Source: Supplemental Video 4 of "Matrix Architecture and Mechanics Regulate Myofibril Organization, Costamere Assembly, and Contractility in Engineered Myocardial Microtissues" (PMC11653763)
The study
The authors seed purified human iPSC-derived cardiomyocytes (about 100 per tissue, no stromal cells added) on synthetic dextran vinyl sulfone fibre matrices suspended between two flexible PDMS posts. They vary fibre alignment, matrix stiffness and post stiffness separately and test how each affects the tissue.

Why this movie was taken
It compares post stiffness with the matrix kept the same (aligned fibres, 0.68 kPa). Brightfield, no fluorescent marker. Two panels, one tissue each: left, soft posts (0.41 N/m); right, stiff posts (1.2 N/m). The posts are the dark horizontal bars at the top and bottom of each panel; the tissue spans between them. Post movement is used to calculate force from the known post stiffness. Tissues were generally imaged after 7 days of culture, without pacing, at 65 frames per second at 37 °C; the playback rate of this file is not stated and no clock is printed. Scale bar 100 µm.

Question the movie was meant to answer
How do the tissue and its posts move over time, and does this differ between soft and stiff posts?

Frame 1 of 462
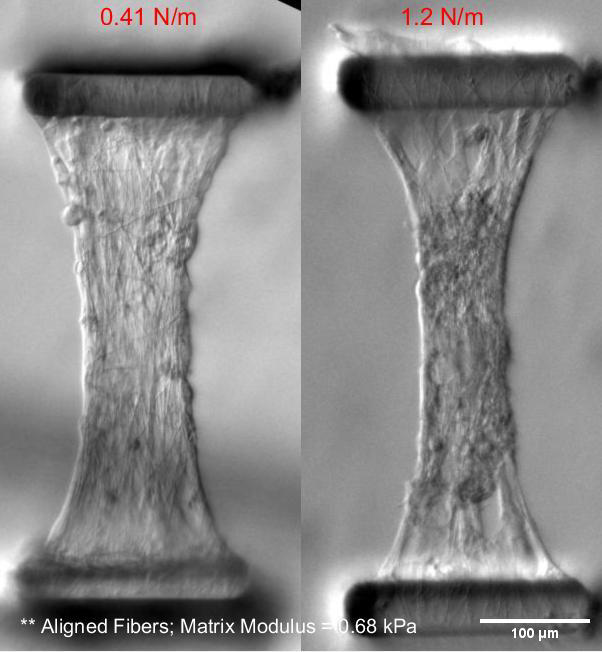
Each panel holds a miniature strip of heart muscle: about 100 human iPSC-derived cardiomyocytes on a suspended sheet of aligned synthetic fibres, anchored to two flexible posts. In cardiomyocytes generally, an action potential admits calcium, which triggers further release from the sarcoplasmic reticulum; calcium binding to troponin lets myosin pull on actin and the sarcomeres shorten, until calcium is pumped away. Gap junctions can spread excitation between cells so that they contract together. Here the cells must beat spontaneously, and their combined pull should bend the posts inward. Fibres and cells are matched, so the comparison asks how mechanical load changes shortening: the stiff posts need about three times more force for the same deflection.

Both tissues are intact and bridge their posts. Their narrowed waists and smoothly curved free edges suggest sustained tension drawing the matrix inward. Lengthwise texture in the soft-post tissue follows the fibres, consistent with cells elongated along the pulling axis, while a few rounded cells sit at its margins. In the stiff-post tissue, cells seem concentrated in the middle, leaving sparser strands near the posts. The soft posts stand slightly closer together, perhaps from greater resting deflection, but one frame cannot separate resting tension from an active beat.

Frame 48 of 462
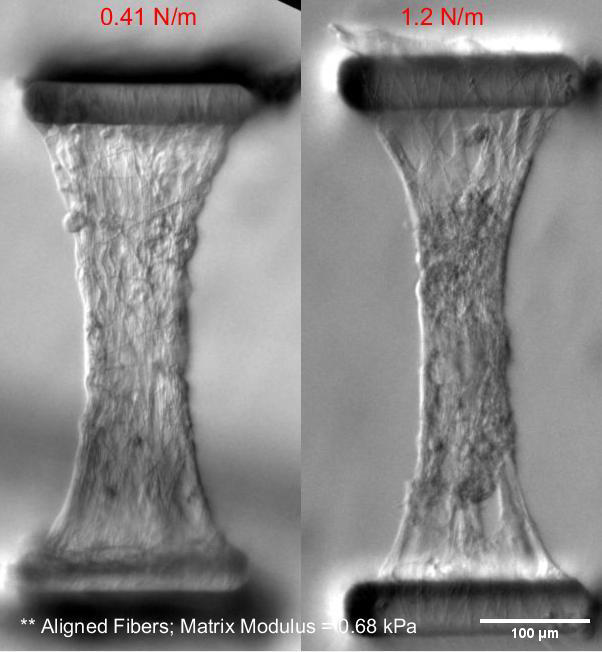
The stiff-post cardiomyocytes beat first. Their twitch starts near frame 5, peaks at about frame 16 and is over by about frame 27. Each post moves inward about 2 µm, or 2–2.5 µN at 1.2 N/m, and the near-equal pull at both ends is what a strip in tension should give. The waist narrows and shifts at the same time: one edge moves in about 5 µm and the other follows it by only about 1 µm, so a slightly bowed tissue probably straightens under tension. It then rests through frame 48.

The soft-post tissue is still through frame 40, then its cardiomyocytes shorten together and by frame 48 each post has moved roughly 6–7 µm, nearly 3 µN at 0.41 N/m. This rapid rise, with both ends displaced together, fits an action potential and calcium release spreading through coupled cells, though neither is seen here. This may not yet be peak shortening.

As it shortens, straight lengthwise strands in its upper and middle parts become wavy, while the lower part stays straighter. Probably some fibres or weakly contracting cells go slack as stronger neighbours shorten. The soft posts' closer spacing in frame 1 was a resting state, not an active beat.

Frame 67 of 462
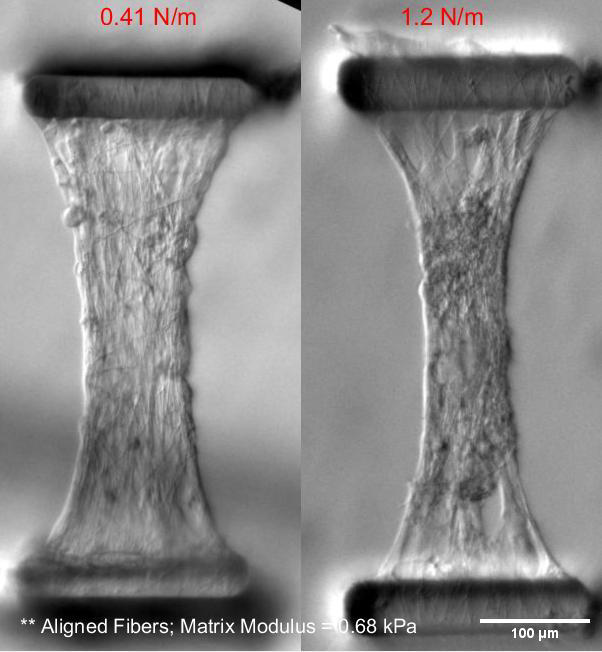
The soft-post cardiomyocytes finish shortening and then relax. The posts move in a little beyond their frame 48 positions, hold near peak around frames 53–59, then spring outward. The upper post's peak deflection is roughly 11–12 µm, about 4.5–5 µN, so frame 48 was indeed on the rising phase. Most of the return comes between frames 57 and 64 and then slows, leaving the posts within about 1.5 µm of rest. In cardiomyocytes generally, SERCA and sodium-calcium exchange remove calcium and crossbridges detach; here the elastic recoil of the bent posts probably re-lengthens the tissue.

The wavy strands straighten again as the posts separate, which supports reversible slackening rather than damage to fibres or cells.

The stiff-post cardiomyocytes start their second twitch near frame 64. By frame 67 each post has moved in about 1 µm, or roughly 1.2 µN, and one edge of the waist about 3 µm. That is half of the first twitch's peak and still rising. The two onsets are about 59 frames apart, so this tissue paces itself.

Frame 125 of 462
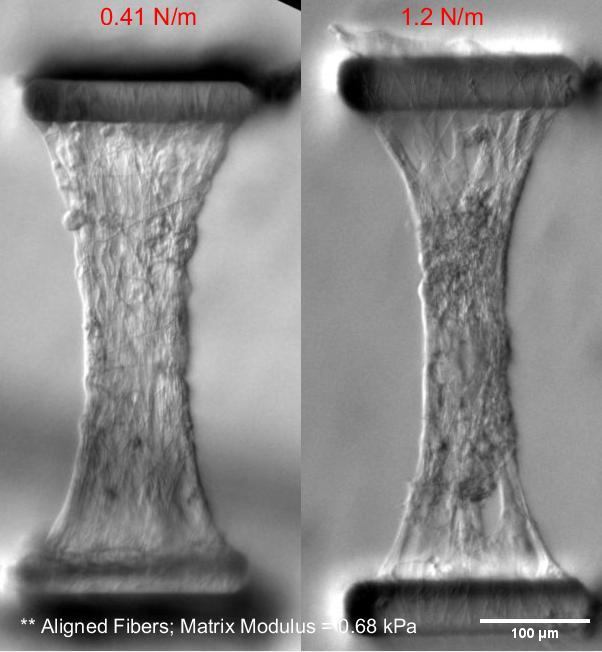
Both tissues pass through diastole and start new spontaneous beats within a few frames of each other. The soft-post cardiomyocytes rest through about frame 119, and by frame 125 each post has moved inward 4–5 µm, nearly 2 µN at 0.41 N/m, less than the first peak and still rising. The two onsets are about 79 frames apart. If each file frame is one 65 fps camera frame, that is about 1.2 seconds, or roughly 50 beats per minute. The still interval suggests diastole, with calcium low until pacemaker-like depolarization, common in iPSC-derived cardiomyocytes, fires the next action potential.

Strands in the upper and middle tissue become wavy again while the lower part stays straighter, so uneven shortening recurs, probably reflecting local differences in cell strength or density.

The stiff-post cardiomyocytes complete their second twitch, peaking near frame 74 with each post in by about 2 µm, as in the first, and are relaxed by about frame 85. They begin a third near frame 122, so frame 125 again catches an early contraction, with each post in by just under 1 µm. This rhythm is faster, about 58–59 frames per beat.

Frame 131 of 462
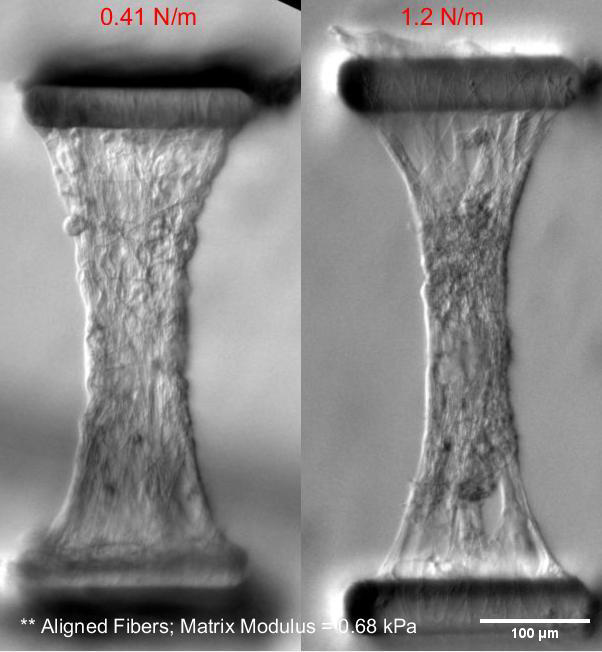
Both tissues are contracting. The soft-post cardiomyocytes are still shortening, so frame 125 was indeed on the rising phase. Each post moves in about another 5–6 µm, for a total near 10 µm, or roughly 4 µN per post, close to the first beat's peak. The upper post gains less per frame toward the end, as expected if contractile force is approaching balance with the bent post's rising resistance. Upper and middle strands become wavier, again fitting slack in less shortened elements.

The stiff-post cardiomyocytes are close to the peak of their third twitch: both posts have moved in about 2 µm from rest, roughly 2.4 µN at 1.2 N/m, matching the first two. Small movement here need not mean weak cells, because each micrometre costs about three times more force. One edge of the waist is in by about 5 µm and the other has moved about 1 µm the same way, so the tissue narrows and swings sideways again. The two tissues are separate, so their overlap in time is probably coincidental.

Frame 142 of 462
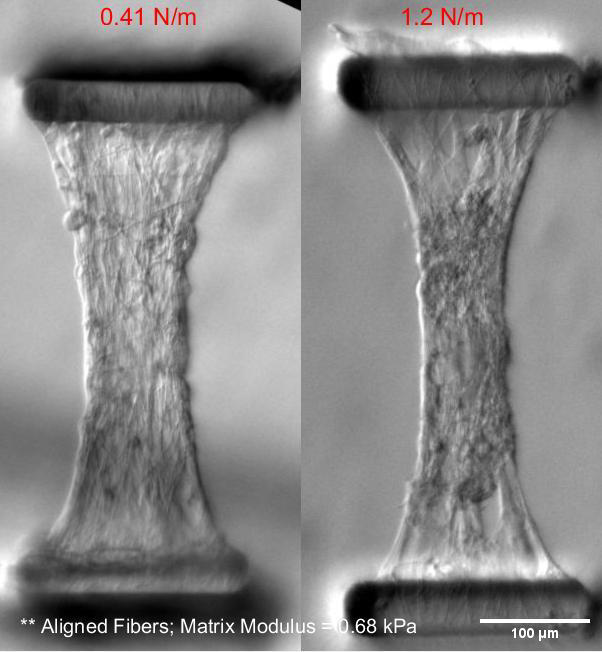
The soft-post cardiomyocytes complete their second contraction and begin to relax. Their posts hold near peak through about frame 138, only about 1 µm beyond frame 131, so contractile force has roughly balanced the posts' elastic resistance. By frame 142 each post has sprung out about 5 µm, close to half its deflection. This hold and fast release match the first beat, and probably reflect falling calcium and detaching crossbridges, with post recoil re-lengthening the cells. Upper and middle strands straighten as tension returns along them, again supporting reversible slack.

The stiff-post cardiomyocytes peak near frame 133 and relax sooner: by frame 142 both posts have returned about 2 µm and the waist edge 4–5 µm. Peak force is again 2–2.5 µN per post, roughly half the soft-post tissue's. The upper border of the cell-dense region moves with each twitch by about 3–4 µm, further than its post, so the sparse strands there are probably stretched and absorb part of the shortening. One tissue per condition cannot establish that load caused the difference.

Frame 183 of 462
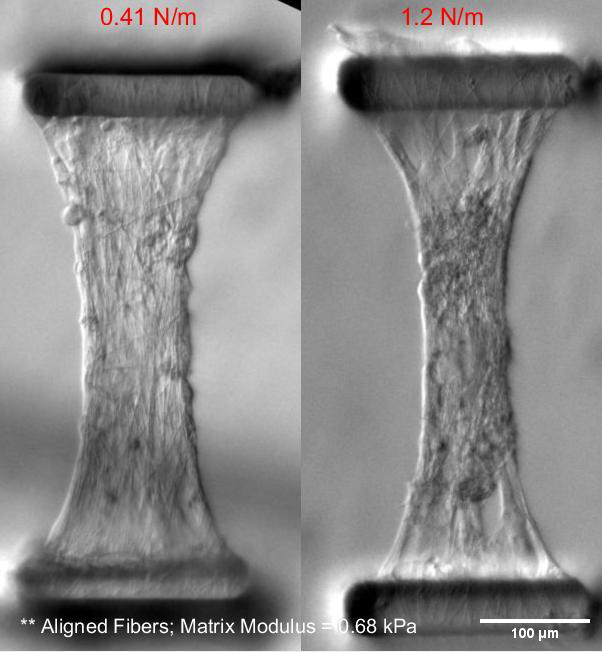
The soft-post cardiomyocytes finish relaxing and then rest. Most of the remaining recoil is over by frame 149, each post moving outward roughly 5 µm beyond its frame 142 position, and the posts and strands then hold still through frame 183. This fast, then flat, return fits calcium clearance and crossbridge detachment letting the bent posts re-lengthen the cells. The upper and middle strands are straight again, so two beats have left no visible lasting slack. No third beat has begun, as expected if the roughly 79-frame interval holds.

The stiff-post cardiomyocytes stay relaxed for most of the interval, then begin a fourth twitch near frame 181. At frame 183 both posts are in by only about 0.6 µm and one edge of the waist by about 2 µm, so this is the early upstroke. The onsets of its twitches are 58–59 frames apart each time, which points to a steady pacemaker, faster than the soft-post tissue's and independent of it.

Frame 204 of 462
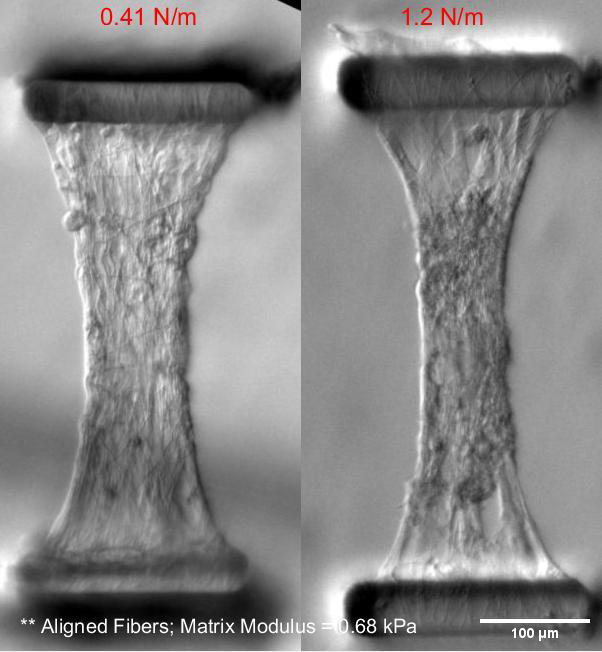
The soft-post cardiomyocytes fire their third spontaneous beat. They stay in diastole through about frame 197, shortening is visible at frame 201, and by frame 204 each post has moved in roughly 5–6 µm, a little over 2 µN and still rising. This matches the early upstroke of both earlier beats, at intervals of 78–79 frames. Such regularity suggests one stable pacemaking source, probably cells depolarizing slowly to threshold and exciting their neighbours through gap junctions. Upper and middle strands buckle again while the lower part stays straighter, so the same regions yield each time, pointing to a fixed difference in cell strength or density.

The stiff-post cardiomyocytes complete their fourth twitch. It peaks near frame 192 with each post in by about 2 µm and one edge of the waist by 5–6 µm, and the tissue is relaxed again by frame 204. Peak deflection has not changed over four twitches. The two tissues are now out of phase, confirming that their earlier overlap was coincidental.

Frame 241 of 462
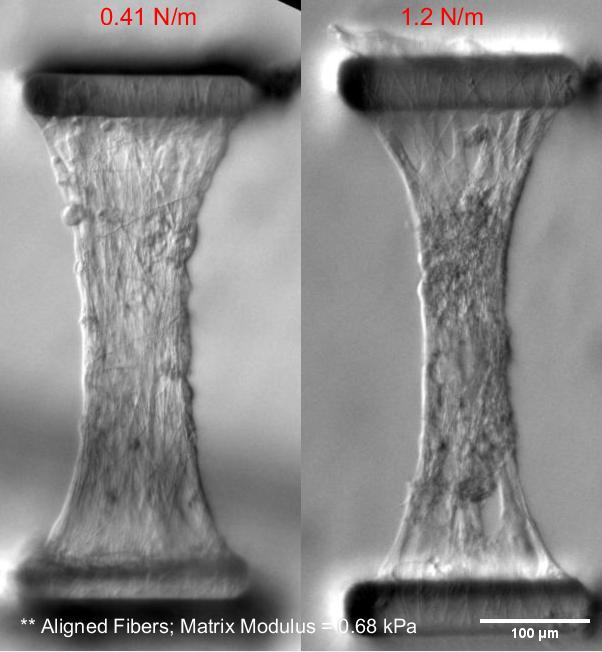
The soft-post cardiomyocytes complete their third beat and return to diastole. Shortening continues past frame 204, carrying the upper post in about another 5–6 µm, and the posts hold near peak around frames 210–216. Total deflection is about 11 µm, or roughly 4.5 µN per post, so successive beats reach nearly the same force. This suggests that each action potential recruits a similar calcium release and a similar set of cells, though neither is seen here. Most of the recoil is over by frame 223 and little movement remains after frame 229. As the posts re-lengthen the tissue, the upper and middle strands straighten again, so their slack remains reversible.

The stiff-post cardiomyocytes rest until about frame 239 and then start a fifth twitch. At frame 241 both posts are in by about 0.6 µm and one edge of the waist by about 2 µm, the same early stage as at frame 183, 58 frames before. The timing and shape of the upstroke repeat closely, so one pacemaking source probably excites the whole strip in the same way on each beat.

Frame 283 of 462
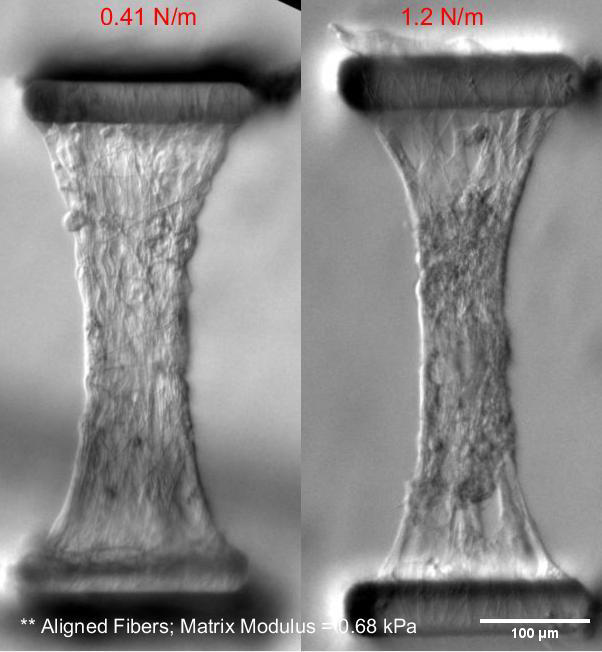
The soft-post cardiomyocytes fire their fourth spontaneous beat. They stay in diastole through frame 276, then by frame 283 each post has moved in roughly 5–6 µm, a little over 2 µN and still on the upstroke. Frames 48, 125, 204 and 283 each catch early shortening, so beats recur every 78–79 frames, strengthening the case for one stable pacemaking source. The abrupt upstroke again fits rapidly shared excitation. Upper and middle strands turn wavy while the lower part stays straighter, so the same regions go slack in every beat.

The stiff-post cardiomyocytes complete the twitch begun before frame 241: it peaks near frame 250 with both posts in by about 2 µm, the waist edge is back out by about frame 262, and the tissue then holds still. Quiet diastole at frame 283 fits the 58-frame rhythm, which predicts its next upstroke near frame 298.

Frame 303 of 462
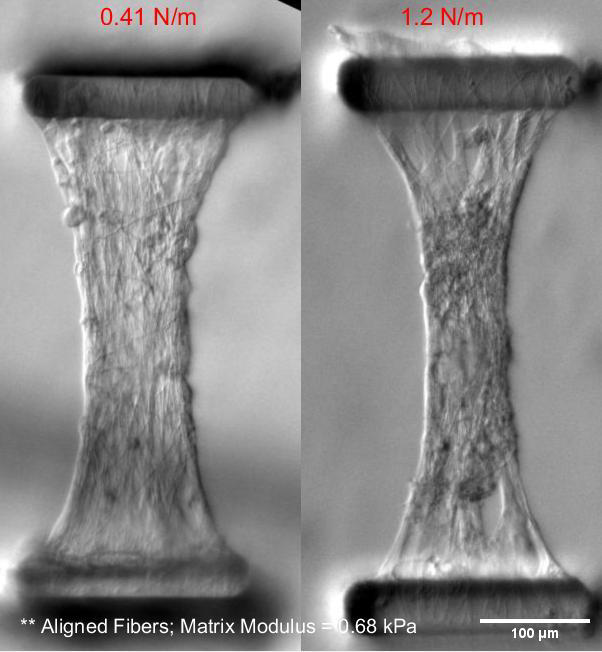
The soft-post cardiomyocytes finish their fourth beat and are most of the way through relaxation. Shortening carries the upper post in another 5 µm by about frame 290, to a peak near 11 µm (about 4.5 µN) at about frame 292, and force is falling by frame 296. The post springs out roughly 5–6 µm from there by frame 300 and more slowly after that, leaving about 1.5 µm of deflection at frame 303. Peak force has barely changed over four beats, so there is no sign of fatigue. The upper and middle strands are straightening as the post recoil re-lengthens the tissue.

The stiff-post cardiomyocytes start their sixth twitch near frame 298, where the 58-frame rhythm predicted it. By frame 303 both posts are in by about 1.5 µm, or nearly 2 µN, and one edge of the waist by 4–5 µm; this is still the rising phase. The regular rhythm corresponds to about 67 beats per minute if file frames are 65 fps camera frames. This tissue contracts as its neighbour relaxes, as independent rhythms would allow.

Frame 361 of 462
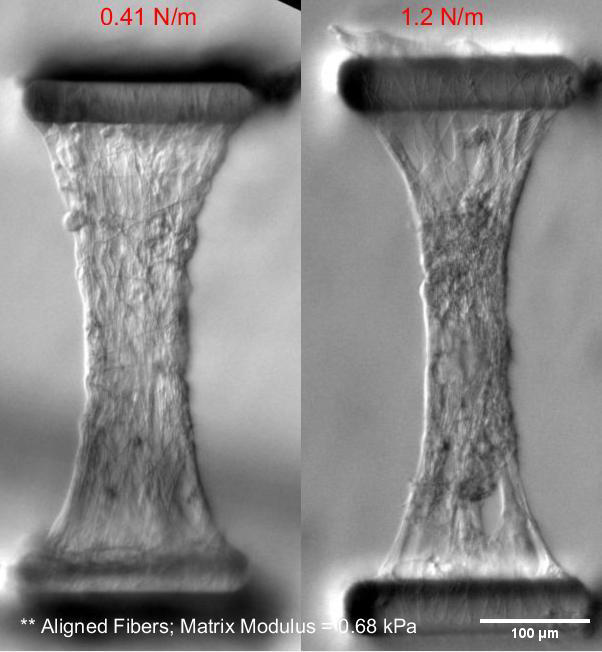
The soft-post cardiomyocytes finish relaxing from their fourth beat by about frame 313, stay in diastole through frame 351, then fire a fifth. By frame 361 each post has moved in roughly 5–6 µm from rest, a little over 2 µN and still rising, 78 frames after the matching point of the fourth beat. Upper and middle strands, straight at rest, buckle again while the lower part stays straighter, so the uneven shortening is a fixed property of this tissue.

The stiff-post cardiomyocytes complete their sixth twitch, which peaks near frame 308 with both posts in by about 2 µm; the waist edge is back out by about frame 322 and holds through frame 351. A seventh is rising by frame 361. Both posts are in by about 1.5 µm, almost exactly as at frame 303, 58 frames earlier, so the upstroke repeats from beat to beat.

Both tissues contract together again, as near frames 125–131. Four stiff-post cycles nearly equal three soft-post cycles, so two independent pacemakers drift back into overlap without any coupling.

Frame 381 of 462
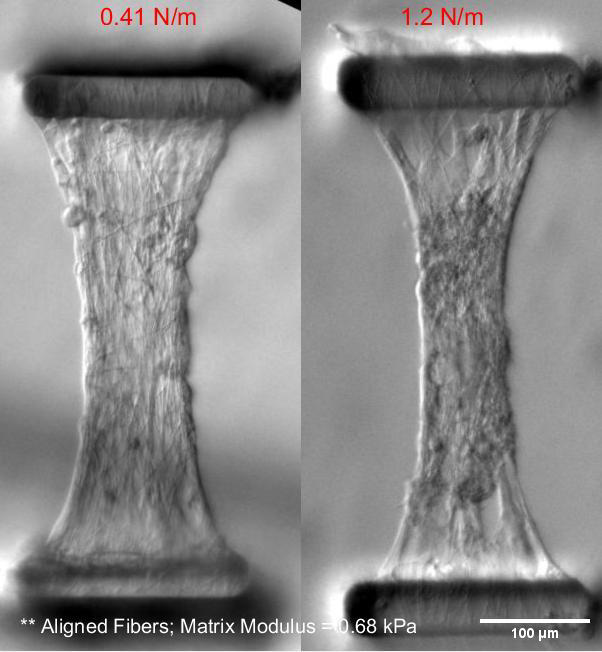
The soft-post cardiomyocytes finish their fifth beat and are in late relaxation. Shortening carries the upper post in another 5 µm by about frame 368, for a total near 11 µm (about 4.5 µN) at about frame 370, so peak force is again unchanged. Force is falling by frame 374; the post is about 7 µm out from its peak position by frame 378, then slows, leaving about 1.5 µm of deflection at frame 381. As before, falling calcium and crossbridge detachment probably release the post. The upper and middle strands straighten as its recoil re-lengthens the tissue.

The stiff-post cardiomyocytes keep shortening past frame 361, from about 1.5 to about 2 µm at each post near frame 367, then relax almost fully by frame 378, sooner than their neighbour. The peak is again 2–2.5 µN. One edge of the waist moves 5–6 µm and the opposite edge only about 1 µm the same way, so the waist narrows by about 4 µm while the tissue also swings sideways. The waist edge is therefore a poor measure of shortening along the fibres.

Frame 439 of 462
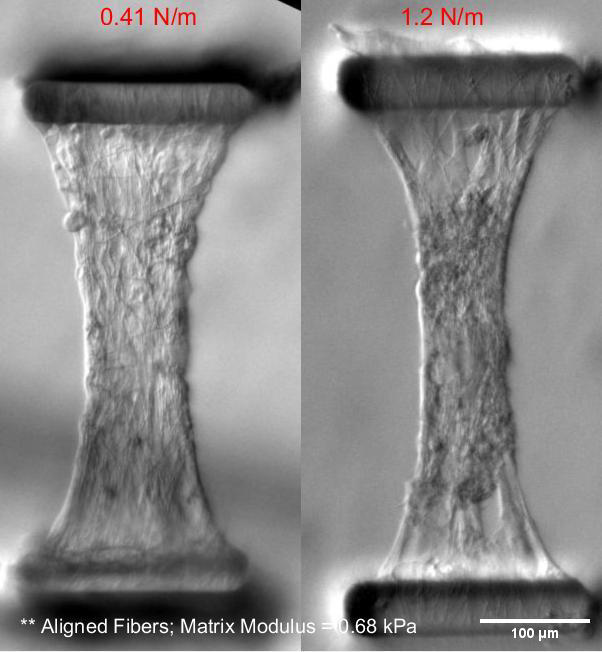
The soft-post cardiomyocytes spend most of this interval in diastole, then fire their sixth beat. The last of the fifth beat's recoil is over by about frame 391, and posts and strands hold still through frame 429. By frame 439 each post is roughly 6 µm in from rest, about 2.5 µN and still rising. That is 78 frames after the matching point of the fifth beat, and the same upper and middle strands have buckled.

The stiff-post cardiomyocytes complete their eighth twitch, which starts near frame 414, peaks near frame 425 with both posts in by about 2 µm, and is over by frame 439. Frames 381 and 439 look alike because they are one cycle apart, not because the tissue was silent.

Taking peaks near 11 and 2 µm, the soft-post tissue does roughly ten times more work per post. Greater load alone would usually reduce shortening while raising force, and in engineered heart tissues with fibroblasts active force rose on stiffer posts (PMC13574545). The lower force here probably also reflects cell arrangement, sparse ends or maladaptation; sustained afterload lowered force in rat engineered heart tissue (PMC3505530).

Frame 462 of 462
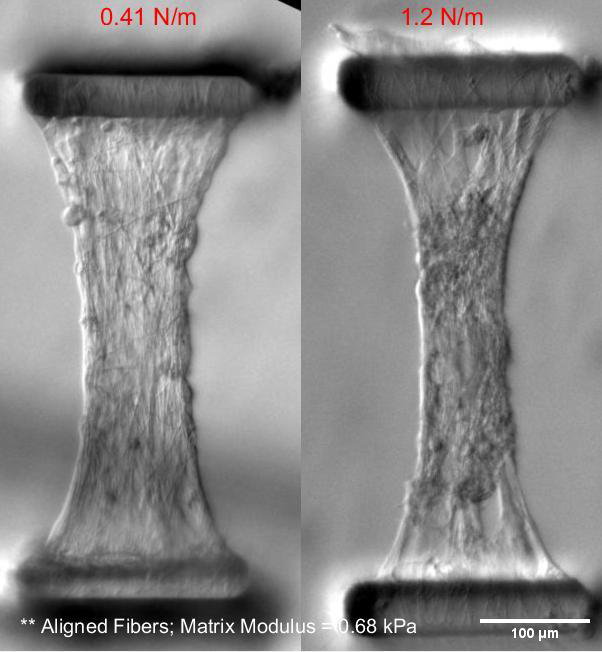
The soft-post cardiomyocytes complete their sixth beat. Shortening slows as it carries the upper post in another 4–5 µm by frame 447, again to a total near 11 µm (about 4.5 µN), and the hold lasts to about frame 451. The post then springs out 8–9 µm by frame 458 and only about 1.5 µm more by frame 462, leaving it within about 0.5 µm of rest. This probably reflects falling calcium and crossbridge detachment, with post recoil re-lengthening the cells and pulling the buckled strands straight.

The stiff-post tissue and its posts stay still, as its rhythm predicts diastole until about frame 473.

Over the movie, the soft-post tissue beats six times, shortening far and at nearly constant force every 78 frames, while the stiff-post tissue twitches eight times, bending both posts about 2 µm every 58 frames. Both keep steady, independent rhythms without visible fatigue. Post stiffness probably limits shortening, but one tissue per condition cannot show that it set the force or rate.

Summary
Each tissue is a strip of about 100 iPSC-derived cardiomyocytes that excites itself, shortens along aligned fibres and bends its posts. Relaxing cells are then re-lengthened, probably by post recoil. In cardiomyocytes generally, action potentials, calcium release and crossbridge cycling drive this; none is visible here.

The soft-post tissue beats six times, with early shortening at frames 48, 125, 204, 283, 361 and 439. Each beat moves the upper post about 11 µm (about 4.5 µN), holds briefly, then releases. Upper and middle strands buckle and straighten every time.

The stiff-post tissue twitches eight times, peaking near frames 16, 74, 133, 192, 250, 309, 367 and 425. Both posts move about 2 µm, or 2–2.5 µN, and each twitch is shorter: about 12 frames at half height against 16 on soft posts. If one file frame is one 65 fps camera frame, the rates are about 50 (soft) and 67 (stiff) beats per minute. Neither tissue visibly fatigues, and both are at or near rest at frame 462.

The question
Yes, the motion differs. The soft posts swing inward about 11 µm at both ends and return almost fully (frames 1, 131, 462), repeating every 78 frames. The stiff posts both move inward too, nearly equally, but only about 2 µm (frames 16 and 131 against 1 and 204), every 58 frames. The stiff-post waist also narrows and swings, one edge moving 5–6 µm and the other about 1 µm the same way.

The movie answers clearly for these two tissues: greater shortening, force and work on soft posts. It answers only partly for post stiffness as the cause, because there is one tissue per condition and their cell distribution differs. The stiff-post force is approximate, since its deflection is small, but it repeats closely over eight twitches.

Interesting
1. The same soft-post strands buckle in every beat while the lower part stays straighter. Weakly contracting cells or passive fibres may go slack beside stronger neighbours. I am confident of the pattern, not the cause. Labelled fibres with sarcomere and calcium reporters would separate these.

2. The stiff-post tissue beats faster (58 against 78 frames). Load could alter pacemaking through stretch-sensitive channels or calcium handling, but chance variation between tissues is as likely: in the study's random-fibre pair (Supplemental Video 5), soft and stiff tissues beat every 55 and 57 frames. The rhythms are certain within this clip; the cause is not. Many unpaced tissues, and changing load on one tissue while imaging voltage, would test it.

3. The stiff-post tissue narrows and swings sideways although both posts are loaded nearly equally, and the upper border of its cell-dense region moves 3–4 µm, further than its post. A bowed tissue may straighten, and sparse compliant ends may stretch, so that part of the shortening never reaches the posts. I am sure of the swing, moderately sure of the stretch. Strain mapping with labelled fibres, three-dimensional imaging and calibration of each post would test this.

